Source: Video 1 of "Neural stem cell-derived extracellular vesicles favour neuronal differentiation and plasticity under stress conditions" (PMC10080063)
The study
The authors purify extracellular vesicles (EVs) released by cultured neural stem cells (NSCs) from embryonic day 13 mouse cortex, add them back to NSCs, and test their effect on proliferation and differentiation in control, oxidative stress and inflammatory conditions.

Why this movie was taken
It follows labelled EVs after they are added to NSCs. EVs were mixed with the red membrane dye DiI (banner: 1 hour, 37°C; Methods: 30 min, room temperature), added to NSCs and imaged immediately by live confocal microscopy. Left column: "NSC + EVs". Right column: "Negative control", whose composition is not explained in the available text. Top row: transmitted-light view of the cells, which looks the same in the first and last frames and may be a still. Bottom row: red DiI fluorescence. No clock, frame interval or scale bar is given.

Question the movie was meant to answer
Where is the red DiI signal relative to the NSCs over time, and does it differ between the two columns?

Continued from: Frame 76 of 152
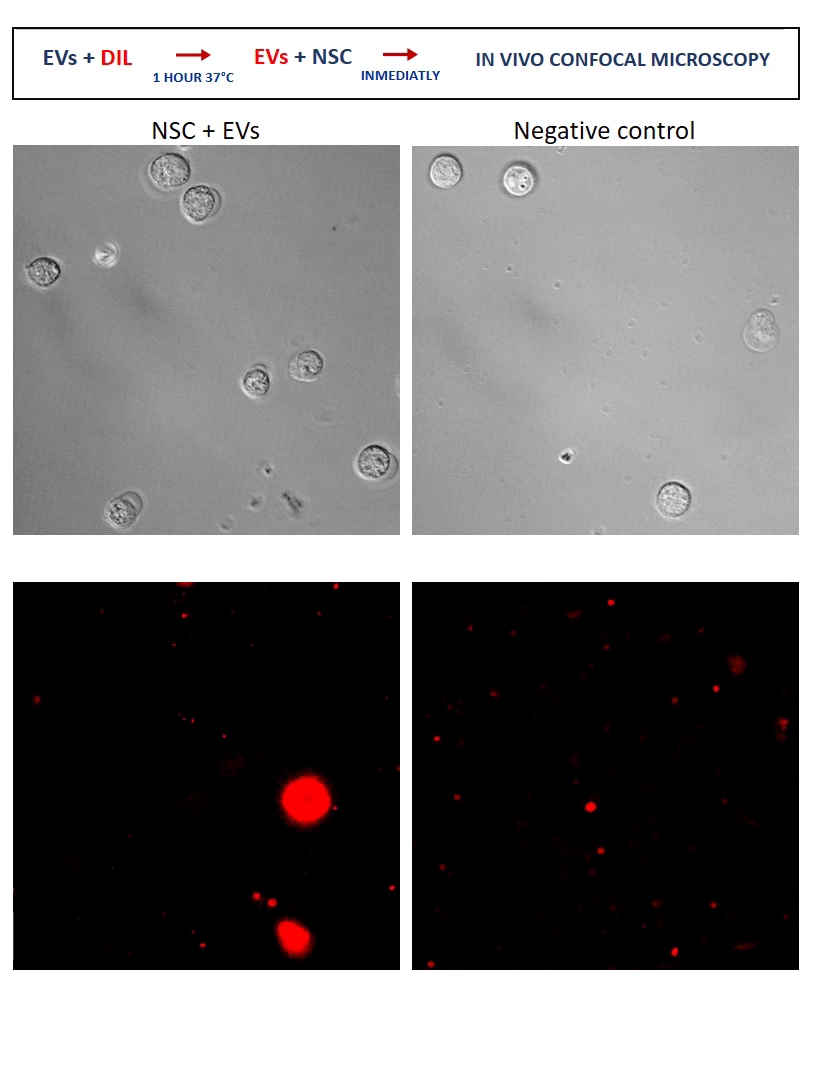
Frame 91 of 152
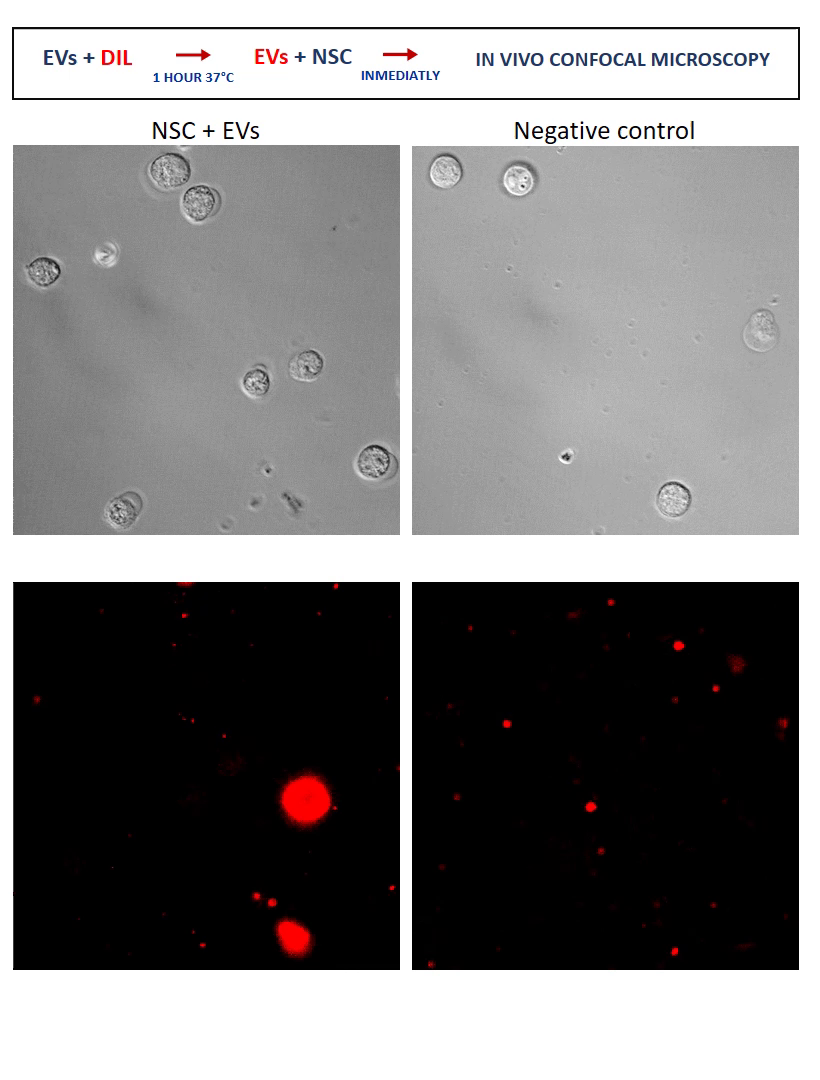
The negative-control NSCs stay free of any DiI rim or fill while particles exchange between the medium and the imaged plane. Two points on the left of the control field, which had only arrived at frame 76, vanish abruptly by frame 80, too fast for the gradual bleaching of their neighbours, so they probably detached or drifted out of focus. Two brighter particles then appear in cell-free areas at frame 84 and stay put. Arrival is therefore not always permanent settling.

These arrivals look random rather than drawn to cells. The control NSCs cover only about 2% of the field, so a handful of landings would be expected to miss them. The particle at the lowest cell's edge still has not visibly passed dye around that cell.

Dissolved dye would need no such hit, and the absence of even a faint rim suggests too little is present to stain these cells detectably. That modestly favours particle delivery for the filled NSC, if conditions match. The EV column is still held.

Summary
Neural stem cells (NSCs) meet DiI-labelled particles that may include EVs. DiI reports membrane lipid, so it can arrive by vesicle binding, fusion, endocytosis or direct dye transfer; in other cells, similar lipophilic dyes transferred even without vesicles (PMC5699187). No frame interval is given, so times are frame numbers. The movie shows ten images per column, one column after the other: EV images change from frame 1 to 40 and are then held, while the control is held until frame 50 and changes to frame 84. Nothing changes after that, to frame 152. At frame 1 the rounded NSCs are essentially unlabelled, while debris is saturated. At frame 10 a particle touches one NSC's edge; at frame 19 that cell has a faint rim with a bright spot at the same place. The rim is nearly continuous by frame 23, strengthens to frame 32, and at frame 36 the cell jumps to a saturated, filled profile. Its neighbour stays dark, and a few other NSCs carry only points. An object cut off by the field's edge, possibly a cell, also gains dye. In the control, particles come and go from frame 54 and older specks dim, but no NSC gains a rim or fill.

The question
The movie answers this partly. In the EV column, most DiI starts outside NSCs (frame 1), then marks one cell's whole edge (frame 23) and nearly its whole profile (frame 36), while other fully visible cells stay dark or carry points. In the control, DiI lies mostly between cells, with no rim or fill in any image; a point on one control cell's edge persists throughout, so such points do not separate the columns. The columns therefore differ mainly through a single heavily labelled cell. The control contains DiI particles of unknown composition, its time steps may differ, and position relies on a still transmitted view, though the ring fits that cell's outline closely. Accumulation of DiI at one NSC's surface is supported. Entry into its interior, intact EV uptake, and uptake by NSCs generally are not shown.

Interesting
1. One NSC labels heavily while its neighbour stays dark. The particle contact at frame 10, followed by a bright spot at the same site, suggests chance delivery by dye-rich particles, but a receptive or damaged cell is possible. The difference is clear; its cause is unknown. Many fields, a viability dye applied during imaging, and a dye-only control carried through the EV purification would help separate these.

2. The cell goes from rim to fill in one image step, without distinct internal spots. A roughly seven- to tenfold rise in the same surface-weighted signal, clipped by saturation, would look much the same and would also widen the profile. Sudden surface delivery, membrane failure and fast endocytosis therefore all remain open. Unsaturated z-stacks with an impermeant DNA dye, endosome markers and endocytosis inhibitors would test them.

3. DiI points persist at several NSCs without visible dye spreading, and the one on the upper pair roughly doubles by frame 40. They may be docked vesicles whose membranes have not merged with the cell's, or adherent aggregates; a speck on debris also brightens after frame 14, so accumulation need not involve a cell. I am fairly sure they persist and overlie cells, but their depth is unknown. Carrying a tagged EV protein such as CD63 alongside a self-quenching fusion dye, imaged in three dimensions, could distinguish these.

